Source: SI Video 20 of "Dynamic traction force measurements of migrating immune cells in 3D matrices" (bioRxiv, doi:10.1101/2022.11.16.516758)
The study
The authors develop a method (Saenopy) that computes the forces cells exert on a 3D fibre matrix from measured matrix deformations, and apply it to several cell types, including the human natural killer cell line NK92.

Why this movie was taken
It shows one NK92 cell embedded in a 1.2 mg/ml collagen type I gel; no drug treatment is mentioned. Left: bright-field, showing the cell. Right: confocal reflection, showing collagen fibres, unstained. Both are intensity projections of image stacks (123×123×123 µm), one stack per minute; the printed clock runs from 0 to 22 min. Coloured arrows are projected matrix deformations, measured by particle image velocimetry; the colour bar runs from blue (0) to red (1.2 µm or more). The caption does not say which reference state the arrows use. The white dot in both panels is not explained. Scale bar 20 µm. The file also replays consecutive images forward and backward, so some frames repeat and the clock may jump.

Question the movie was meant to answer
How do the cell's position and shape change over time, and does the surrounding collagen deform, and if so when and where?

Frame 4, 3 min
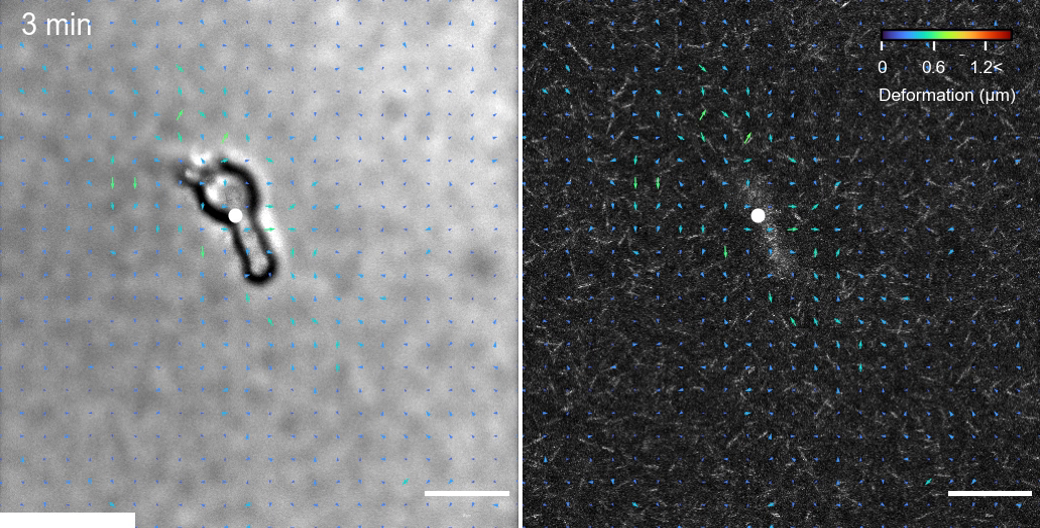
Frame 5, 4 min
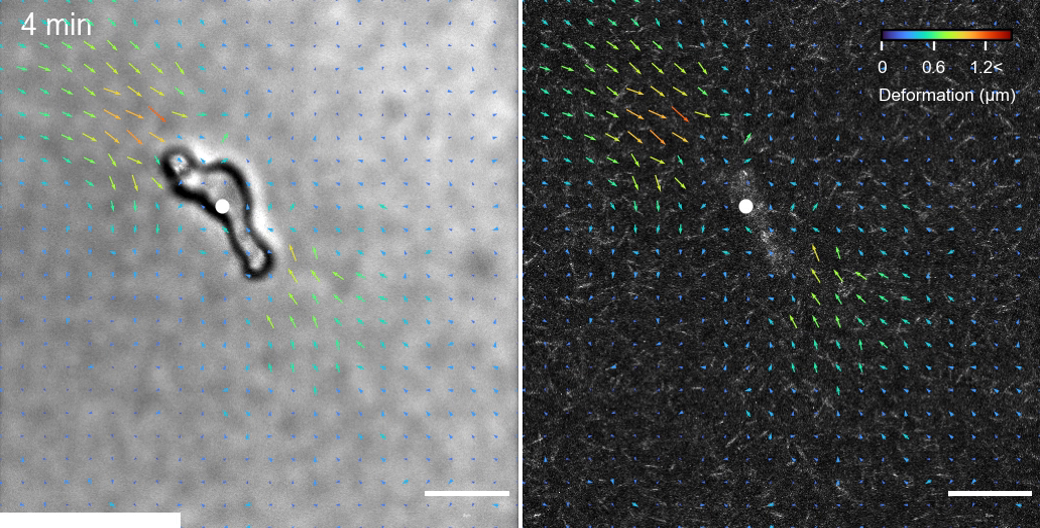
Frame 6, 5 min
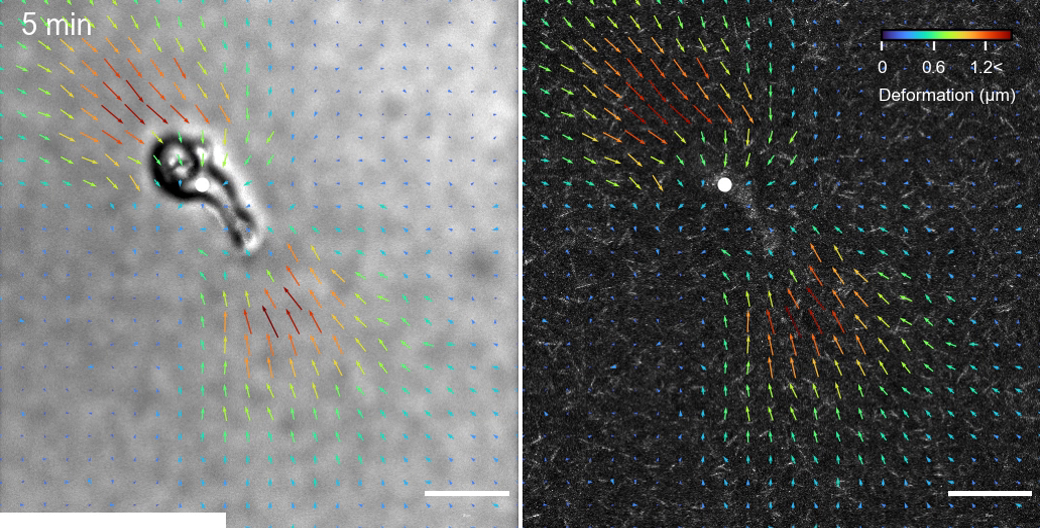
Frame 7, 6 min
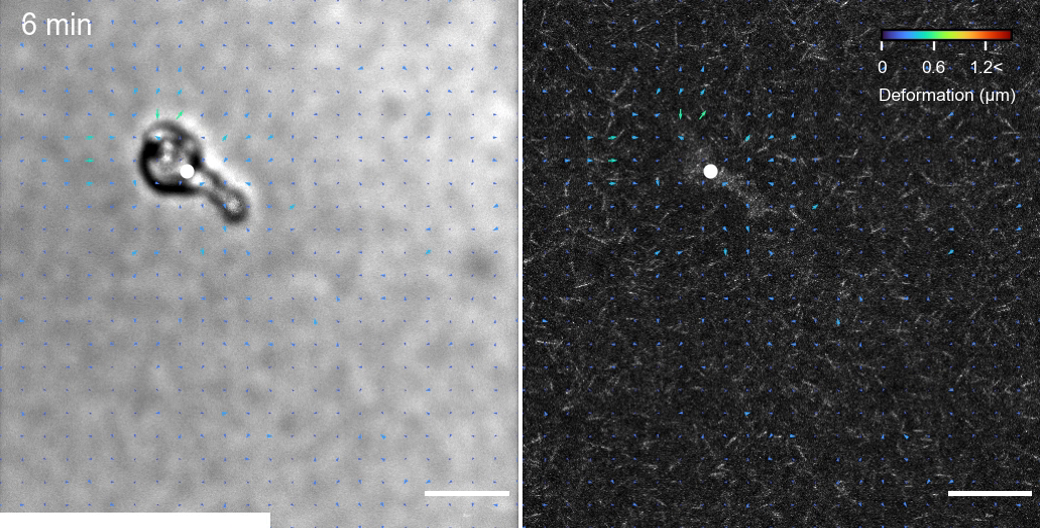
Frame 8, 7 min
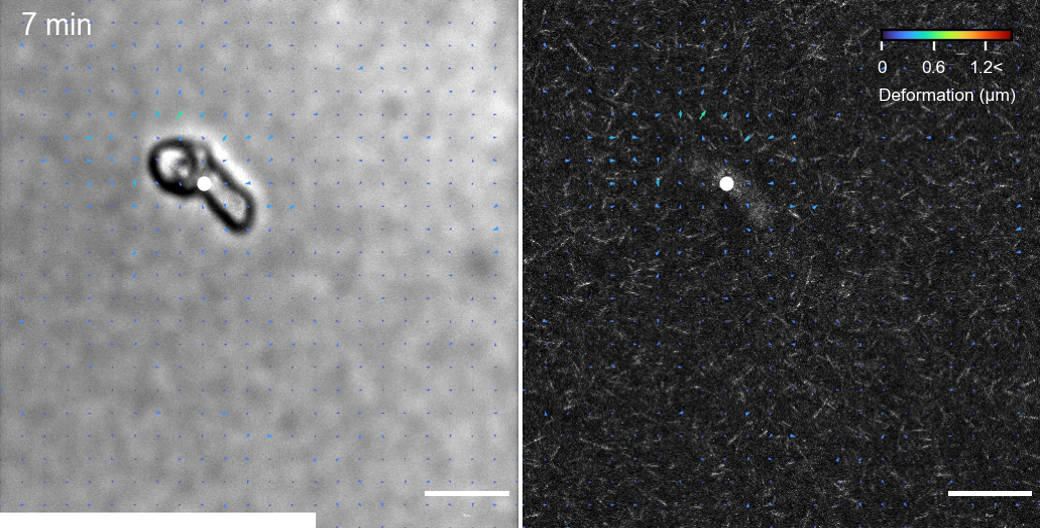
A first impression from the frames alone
Similar volume transfers through a waist occur with and without traction. Seen: at 3-5 min a ragged protrusion becomes a knob and then a large front lobe, while fibres at both ends move inward by at least 1.2 µm. At 13-15 min the cell empties its front lobe and backs up about 5 µm, and at 21-22 min a knob again grows into a lobe about 10 µm wide, both without a two-sided pull. Shape change and volume flow alone therefore do not predict traction. Inference: the pull may be a conditional gear, engaged only for a first passage, for a stiff cargo such as the nucleus, or when both ends happen to be anchored. The recording ends at 22 min, so a late pull after the last transfer could be missed.

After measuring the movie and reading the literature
Later cell shape shifts lack a matrix pull
One immune cell pulled hard on the collagen while moving its whole body forward, but not detectably in two later, gentler shape shifts; the paper already plots this for the same cell, and the events are less alike than first thought.

In one recording of one NK92 cell, one whole-body move came with a strong pull on the collagen, and two later shifts of shape and position came without a detectable one. The first reader called these transfers similar. The force difference is real; the similarity is not. Cause cannot be tested here: nucleus, myosin, adhesions and pore are unlabelled or unresolved.

Force. Large arrows appear only at 4 and 5 min. Fibre motion measured with arrows masked is inward by 0.67 µm in front and 0.31 µm behind over 3-5 min, and at most 0.06 µm in size over the later events. None of 14 one-minute intervals after 8 min shows a two-sided pull above 0.012 µm, while an artificial 0.1 µm pull is recovered. The later movement is real, about 5.5 µm backward between 14 and 16 min.

Shape. The narrowest width is 5-6 µm in the burst and 12-13 µm later, and this holds across segmentation settings at the frames retested. The share of projected area crossing a fixed line is 60% in the burst, 36% backward later, and 20% in the last, unfinished event. Projected area changes, so volume cannot be inferred, and overlapping lobes may fake part of the waist.

Against a simple 'tight place causes force' reading: the cell had a 6-7 µm neck with almost no force before the burst; it kept moving at nearly 5 µm/min while force fell; the early narrow part lies behind the body; and across gels pore size and stiffness are confounded. I therefore keep the timing, and hold resistance as the cause at about even odds.

Source. Fig. 2c plots this cell, with my dot steps matching its speed curve. Speed rises at 14-15 and 21-23 min with near-zero contractility. The text says cells migrate in both phases, and the caption links this burst to a constriction. SI Fig. 7a shows the burst as a two-sided 34 nN pull. 49 of 52 control cells exceeded 5 nN at some time, while correlations of force with speed and shape were only moderate. SI Figs. 5, 6 and 17 score whole cells, not events. SI Figs. 4 and 12 were not opened.

Repeats. None of five opened movies is an independent scored repeat; two show the same cell, and the DIC movie lacks a positive control.

Literature. In T cells, myosin IIA is needed to move the nucleus, but not much of the cytoplasm, through endothelium. That makes a nuclear 'gear' plausible, not new, and untested here.

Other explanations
1. Nuclear or first-passage 'gear' (the reader's idea): about 15%. FOR: known for T cells at endothelium. AGAINST: nothing direct; no nucleus label and 1 event with force. 
2. Anchorage switch, both ends gripping only at 3-5 min: about 20%, may coexist. FOR: two-sided pull. AGAINST: nothing direct; adhesions unlabelled. 
3. Rotation or lobes overlapping in projection fakes the waist at 9-15 min: likely contributes. FOR: area changes, dark internal band with hardly any outline notch. AGAINST as a full explanation: the centre moves about 5.5 µm. It cannot explain the missing force. 
4. Missed force, about 5%: pulses shorter than 1 min or out of plane. My measure saw residual front recoil at 6->9 min (-0.17 µm) when Fig. 2c falls from about 10 nN, but nothing at the rear (-0.01), so a moderate two-sided pull could look one-sided. AGAINST: the authors' 3D force is near zero later. 
5. Median reference hides force: a constant pull could be hidden, a new one not; frame-to-frame motion needs no reference. 
6. Pull after the recording: Fig. 2c adds 23 min, still near zero; later is untested.

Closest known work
Nearest: the source preprint 10.1101/2022.11.16.516758 (opened): same cell, same dissociation plotted. Left as new: only that the two force-free events are wider and partial, which is a qualification, not a finding. 
Nearest other paper opened, passages only: PMC3777879. T cells without myosin IIA thread much cytoplasm through endothelium but fail to move the nucleus. Same: easy cytoplasm passage versus contraction-dependent nuclear passage. Different: endothelial barrier, genetic loss of myosin; the passages read report no matrix force measurement. It also raises squeezing from within without force transmission to the surroundings. 
Not opened, abstract openings only: PMC11970720 (summarises flowing and squeezing in dendritic cells) and PMC7480866 (simulated push-pull versus rear-squeezing); PMC9110550 (tumour cells); PMC11338266 (nuclei in channels), a check.

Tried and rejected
- First segmentation lost pale rims at 5, 6 and 22 min; second included the halo; widths use the third and its variation. 
- A front-neck finder at 4 min picked the body, not the knob; its areas are discarded. The width of the knob's own neck at 4 min was therefore not obtained. 
- DIC movie, 60-s matrix motion: in well-correlated pairs mean inward part at most about 0.06 µm and dipole part at most about 0.08, including minutes with 2-5 µm steps. Refocusing breaks some pairs and there is no large burst as control, so it counts neither way. 
- Results against my reading: narrow neck before the burst with almost no force; fast movement at 6-7 min with falling force; 4->5 min one-minute measure is one-sided (front +0.30, rear -0.01), probably because dense arrows mask the fibres; pore size and stiffness not separable in SI Fig. 6.

